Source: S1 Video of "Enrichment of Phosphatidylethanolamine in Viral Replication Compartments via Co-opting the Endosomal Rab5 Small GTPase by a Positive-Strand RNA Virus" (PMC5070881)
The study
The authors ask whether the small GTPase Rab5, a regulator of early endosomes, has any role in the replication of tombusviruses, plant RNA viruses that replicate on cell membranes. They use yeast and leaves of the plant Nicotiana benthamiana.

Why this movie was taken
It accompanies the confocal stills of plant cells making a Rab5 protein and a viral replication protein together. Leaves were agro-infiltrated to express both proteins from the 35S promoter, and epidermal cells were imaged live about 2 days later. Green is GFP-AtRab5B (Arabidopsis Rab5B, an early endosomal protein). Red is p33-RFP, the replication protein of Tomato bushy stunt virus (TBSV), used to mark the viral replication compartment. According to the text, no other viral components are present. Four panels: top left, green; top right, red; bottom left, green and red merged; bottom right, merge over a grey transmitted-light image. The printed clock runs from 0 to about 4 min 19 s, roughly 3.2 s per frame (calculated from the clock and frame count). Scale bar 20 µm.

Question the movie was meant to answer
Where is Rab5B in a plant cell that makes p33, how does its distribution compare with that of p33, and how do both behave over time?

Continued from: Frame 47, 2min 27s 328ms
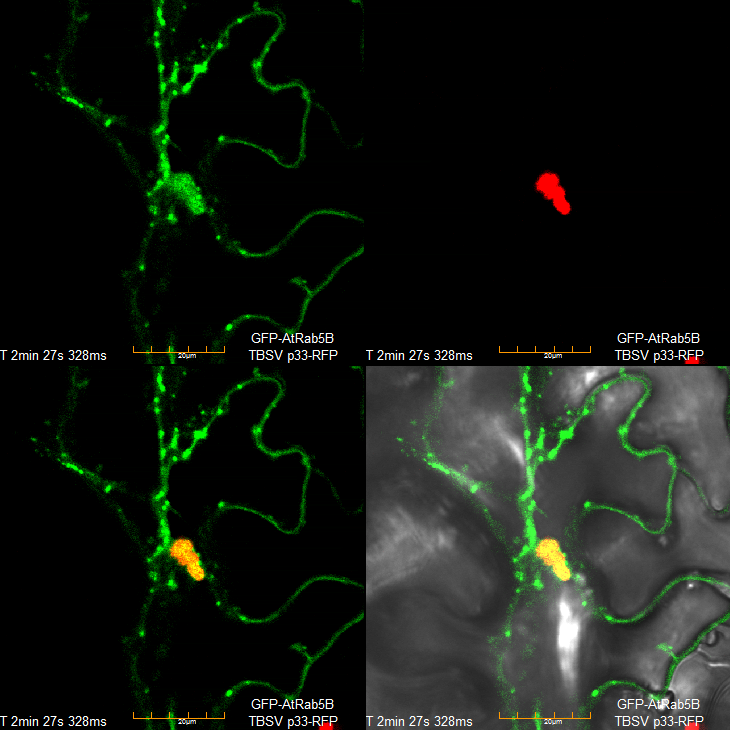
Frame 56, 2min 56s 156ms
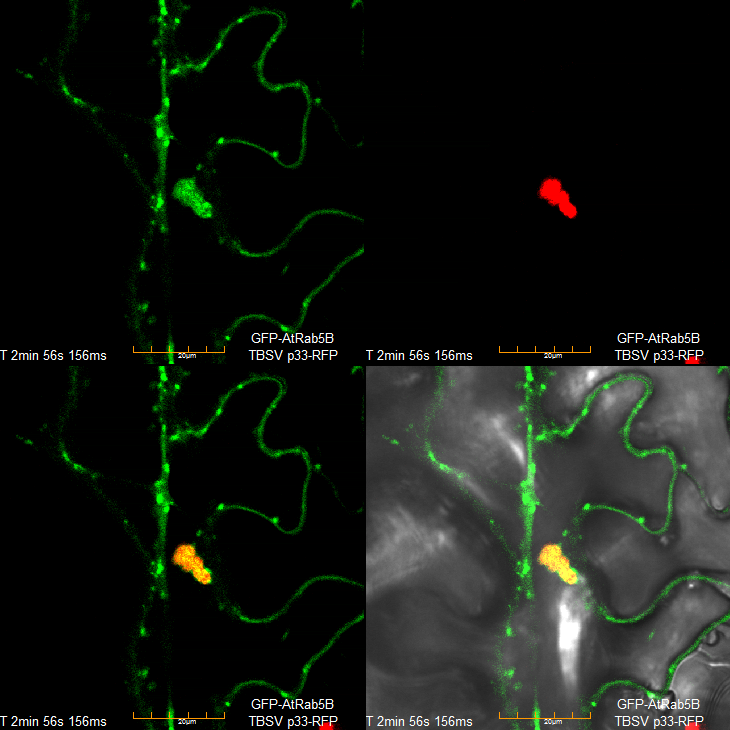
The main cytoplasmic strand pulls clear of the p33 compartment, separating the two Rab5B populations. Between about 2 min 40 s and 2 min 53 s, the strand straightens and leaves a gap of roughly 2 µm beside the broad end. Faint signal now continues below along the path of the strand that had faded, so regained tension along that line may have drawn the upper strand straight, though focus could contribute.

p33-free Rab5B puncta largely disappear from the strand-side flank, while beads and clumps line the detached strand, including one about 14 µm from p33. There, strand traffic explains the puncta better than capture by p33. On the opposite side, however, bright Rab5B beads still hug the tip's outer edge, having been there for the better part of a minute, so some endosomes may be held by p33 or by the cortex next to it. The compartment shifts only about 1–1.5 µm and keeps granular Rab5B throughout, so its Rab5B pool does not need close contact with this strand; slow exchange remains possible.

Above, the V-shaped bridge zips into a single short link, and the cortical spur far below shrinks to a fragment, both consistent with remodelling under tension.

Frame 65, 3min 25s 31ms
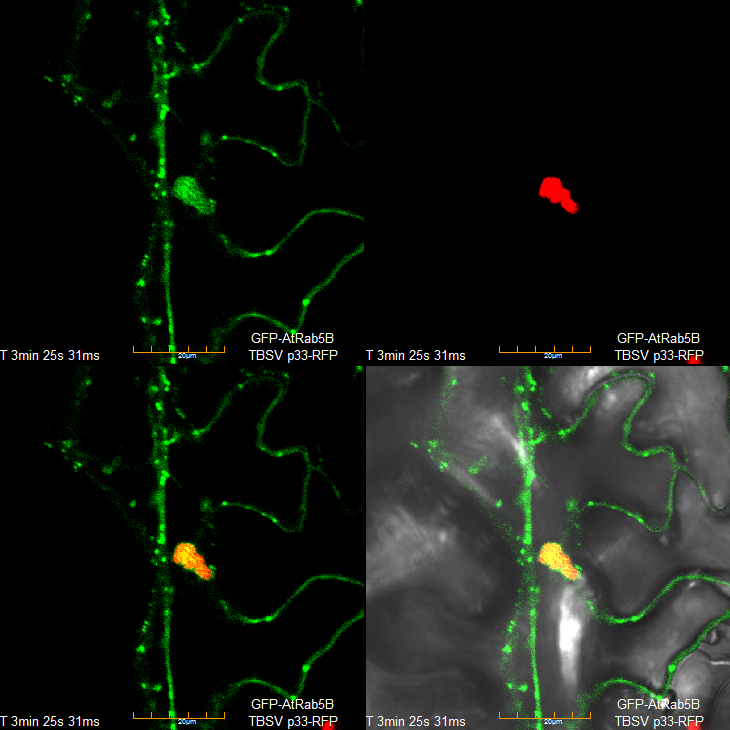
The main strand re-forms as a continuous track past the p33 compartment. Along the path that had nearly faded, Rab5B signal returns by about 3 min 6 s and strengthens over the next 20 s. Reappearance on the same line makes breakage, which I had allowed, less likely than temporary thinning or a focus shift. A side strand also bridges to the main strand at a Rab5B clump, moves its attachment farther from p33, then fades; the clump spreads into beads.

The p33 compartment shifts by less than 1 µm despite this. It lies between the ends of two cortical outlines, so cortical cytoplasm probably holds it. Rab5B persists throughout, though weaker toward the tip again, perhaps through tilt.

p33-free Rab5B puncta cluster on the strand opposite the broad end at about 3 min 19 s, then thin out within 7 s. Others appear between p33 and the neighbouring lobe, suggesting traffic can reach it by a second, cortical route. Again, no fusion is visible.

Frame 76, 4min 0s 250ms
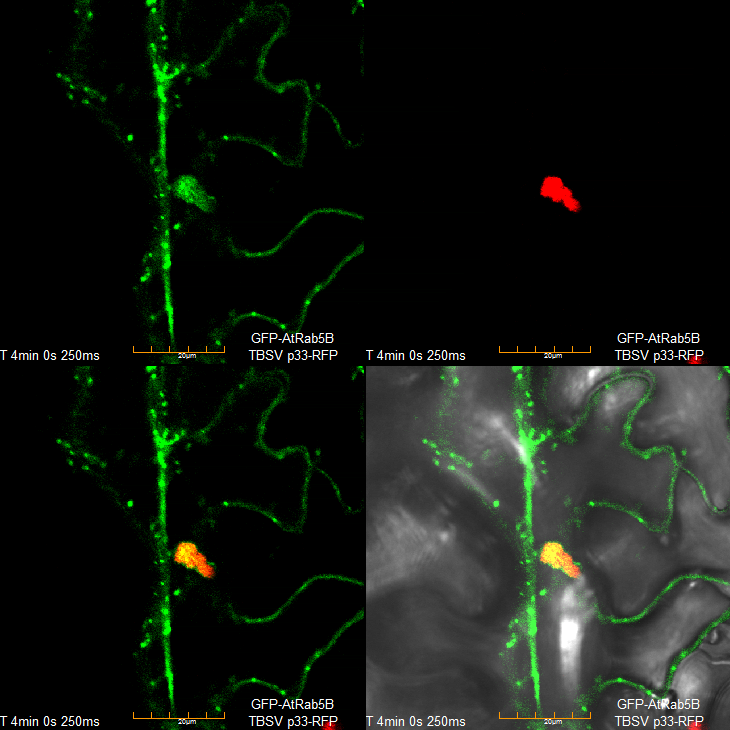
The endosome traffic redistributes along a stable main strand while the p33 compartment stays parked, shifting less than 0.5 µm. Rab5B beads build up at the branch point above over about 20 s, forming a clump by 3 min 47 s. They then partly spread into small beads on the short side arm, as expected of another temporary bottleneck. Below p33, the thin, smooth strand gains beads and thickens, probably as streaming brings in cytoplasm and endosomes. A parallel file of puncta beside it bunches up, then loosens.

Two puncta appear between p33's broad end and the strand at about 3 min 44 s and are gone within about 3 s, with no visible fusion. By contrast, a small Rab5B patch stays against the tip's outer edge, away from the strand, throughout. An isolated punctum about 14 µm from p33, on a faint strand across from it, also holds its position throughout. Endosomes can therefore apparently pause without p33, so the patch at the tip is not by itself evidence of capture.

Rab5B persists throughout the p33 compartment, weaker toward the tip. Some upper cortical outlines also dim, so focus could contribute.

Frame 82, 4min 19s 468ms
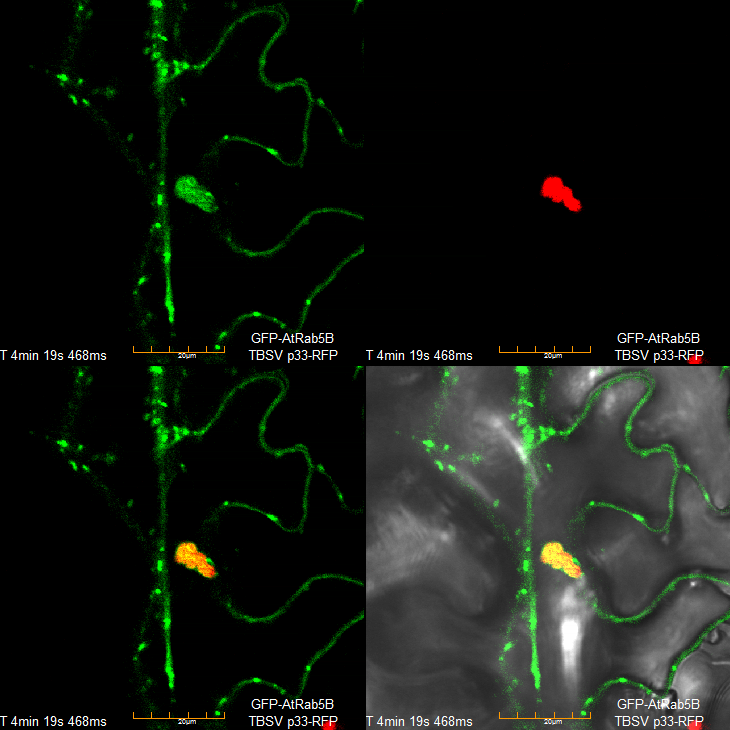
The endosomes keep streaming while the p33 compartment stays parked, shifting less than 0.5 µm. Beads crowd the main strand above the branch point for several seconds until about 4 min 16 s, then thin out. The stretch between the branch and p33 also loses most of its beads and dims, and the parallel file below p33 grows sparse. None of this traffic builds up beside p33: the strand-side flank is nearly clear at the end, and only a small Rab5B bead remains against its outer edge. At the branch, the side arm becomes a small beaded web continuous with the neighbouring cortical outline.

The isolated punctum I used as evidence of pausing without p33 holds its place until about 4 min 16 s, then fades. Rab5B again looks more even across p33, though still weaker at the tip, as cortical outlines sharpen, so a focus shift probably contributes to both changes.

Over the whole movie, Rab5B therefore persists in the p33 compartment while most p33-free endosomes turn over around it. A bead overlapping p33 for about 19 s and the Rab5B that stayed at its outer edge after about 2 min are the only hints of longer association. The movie does not show how the compartment's pool arrived, whether it exchanges, or whether it supports replication.

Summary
In these leaf epidermal cells, Rab5B occupies a p33 compartment as well as p33-free puncta, probably endosomes, in cortical cytoplasm and strands. p33 had already assembled one lobed body, about 5 by 10 µm, by 0 s. In other work TBSV compartments consist of aggregated peroxisomes [PMC5963807], but no organelle marker confirms that here.

The body kept granular Rab5B throughout. Relative to the cell outlines it travelled about 6.5 µm by 1 min 36 s, pivoting mainly between about 42 s and 1 min 14 s, then crept only about 2.5 µm more by 4 min 19 s, with small tip swings. Its Rab5B signal faded and recovered at the tip, probably with tilt or focus.

Most p33-free puncta rearranged within seconds, probably by actin-myosin streaming. They repeatedly crowded the body's strand-side flank and cleared, with no visible fusion. Two exceptions lasted: one bead overlapped p33 from about 1 min 30 s to 1 min 49 s, and Rab5B stayed along the tip's outer edge from about 2 min to the end. Similar clumps formed and dispersed at strand junctions without p33. The strands also remodelled: a Y-junction unzipped by 1 min 20 s, the strand below the body faded by 2 min 18 s and returned by about 3 min 6 s, and the main strand left a gap beside p33 by 2 min 53 s.

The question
The movie answers partly. Location and behaviour are clear: Rab5B overlaps p33 across the main body at 0 s, 42 s, 2 min 27 s and 4 min 19 s, and turns with it between 42 s and 1 min 36 s. Other Rab5B remains on mobile, p33-free puncta. The 2 min 56 s and 4 min 19 s frames are most telling, because Rab5B stays in the body after strand-side puncta have largely cleared.

Recruitment by p33 is not shown: assembly precedes the movie, no p33-free cell is included here or in the companion movies, and both proteins are overexpressed. Saturated p33 hides fine overlap. Exchange and any role in replication remain untested.

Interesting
1. A second p33-channel body, at the field's edge, shows no obvious Rab5B in any frame. p33 bodies may differ in age or Rab5B content, or that cell may make little GFP-AtRab5B; it could even be an autofluorescent chloroplast. Confidence is low because it is cropped. A companion TBSV movie also has one small body without Rab5B beside a large one rich in it. Test: survey many bodies in co-expressing cells from early assembly onward.

2. A few Rab5B beads stay with the p33 body while most stream past. They may be docked, or trapped between p33 and the cortex. Their persistence is clear; its cause and the identity of single beads are not. Test: fast three-dimensional imaging, with photobleaching of the body's Rab5B to measure exchange.

3. The body slows and parks between cortical outlines. It may become anchored, or leave faster-flowing cytoplasm. In a companion movie with labelled actin, a small p33- and Rab5B-positive structure travels along an actin-marked strand and stops beside a Rab5B clump, so actin transport of such structures is plausible. Test: image actin and ER with the body, and apply latrunculin B or myosin inhibition.

4. Rab5B puncta clump at strand junctions and disperse as strands rearrange, so strand geometry may set where endosomes pause. Confidence is moderate. Test: track puncta with an actin marker, with and without p33.

